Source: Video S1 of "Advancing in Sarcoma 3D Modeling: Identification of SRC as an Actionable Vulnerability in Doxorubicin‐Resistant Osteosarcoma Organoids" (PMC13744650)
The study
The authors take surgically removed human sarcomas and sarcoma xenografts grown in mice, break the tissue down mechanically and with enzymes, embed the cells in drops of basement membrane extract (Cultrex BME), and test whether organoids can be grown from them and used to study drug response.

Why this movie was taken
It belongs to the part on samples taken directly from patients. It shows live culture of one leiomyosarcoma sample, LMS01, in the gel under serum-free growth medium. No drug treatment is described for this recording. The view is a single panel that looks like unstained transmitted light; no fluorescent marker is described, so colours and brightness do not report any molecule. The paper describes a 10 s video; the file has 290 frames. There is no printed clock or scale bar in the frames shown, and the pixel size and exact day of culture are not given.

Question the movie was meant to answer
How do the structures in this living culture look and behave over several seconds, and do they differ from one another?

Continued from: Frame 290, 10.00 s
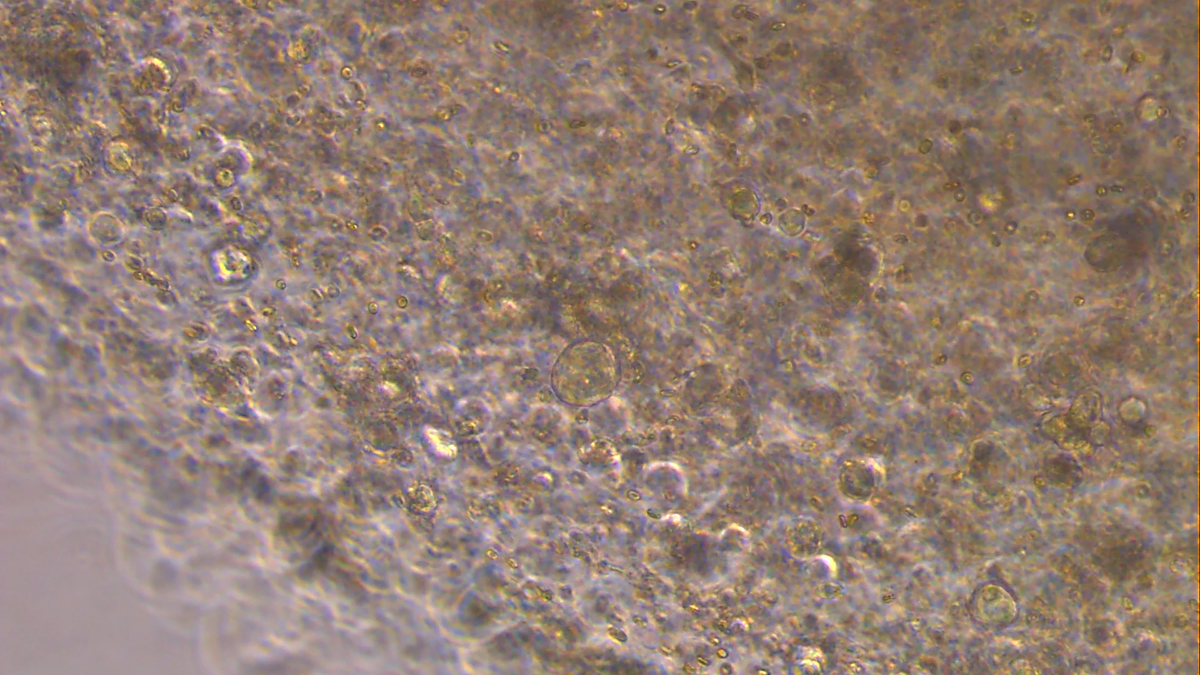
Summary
One rounded body turns steadily inside an otherwise almost still leiomyosarcoma culture. A bulge on its flank appears at about 0.90 s and then every 0.98 s until 9.69 s, ten times in all, and its granular texture, clear crescent and rim repeat with the same rhythm. Outline features travel one way round, anticlockwise as viewed, and the sequence of views never runs backward as it would in rocking. The area varies by only a few percent, so the body is not pulsing. Continuous rotation of an uneven, fairly rigid body, about one turn per second, is the best reading. The contents do not wheel round in the plane of view, so the axis is probably tilted, and the motion may include some wobble.

The small changes within a tenth of a second and the larger differences between distant moments are phases of this one rhythm. The views at 0.00 and 6.89 s match because seven turns separate them; only the last turn repeats less exactly. The body neither grew, shrank nor left its site. Neighbouring bodies and gel keep their positions, so stage movement or bulk flow is not the cause. Only material close to the sphere quivers in step: a granular patch against its flank shifts by at most about 2% of the sphere's diameter, either through slight mechanical coupling or because the turning body bends the light. External beating cilia are a probable motor, but none was seen.

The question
The movie answers this partly. Structures clearly differ in form: a large, thin-walled granular sphere, roughly five times as wide as the tiny refractile ovals are long, lies among smaller round bodies and dark dense clumps. They also differ in behaviour. The large sphere changes outline and position periodically throughout, while bodies touching it stay put. No other structure in the field shows this rhythm or comparable movement, although faint or out-of-focus motion could be missed. The movie cannot tell which structures are tumour cells, whether still ones are alive, what drives the sphere, or whether such movement is common in this sample.

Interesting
First, the sphere may be a ciliated epithelial body with its cilia facing outward, since inward cilia would mainly stir its contents and the contents here keep their arrangement. Spheroids from healthy human nasal lining, with outward cilia beating at about 9 Hz, can spin around their own axis (PMC5364668). That would suggest non-tumour epithelium carried over from the resection, though the tumour's site is not given here; a contaminating ciliated organism is another possibility. Confidence is moderate to low. High-speed, high-magnification imaging, acetylated tubulin and EpCAM staining, and sequencing for the tumour's mutations and for non-human DNA would test this.

Second, the sphere turns while its neighbours barely move, so it probably has little adhesion to the matrix and sits in a fluid-filled pocket. Confidence is moderate. Tracer beads, laminin staining and integrin imaging would show the gap and any attachments.

Third, the rhythm holds near 0.98 s for ten cycles, suggesting a steady motor working against constant drag. Confidence in the period is high if playback is real time; confidence in full rotation rather than a one-way wobble is moderate to high. Tracking a labelled surface point in three dimensions would separate the two, and changing medium viscosity or inhibiting dynein would test the motor.

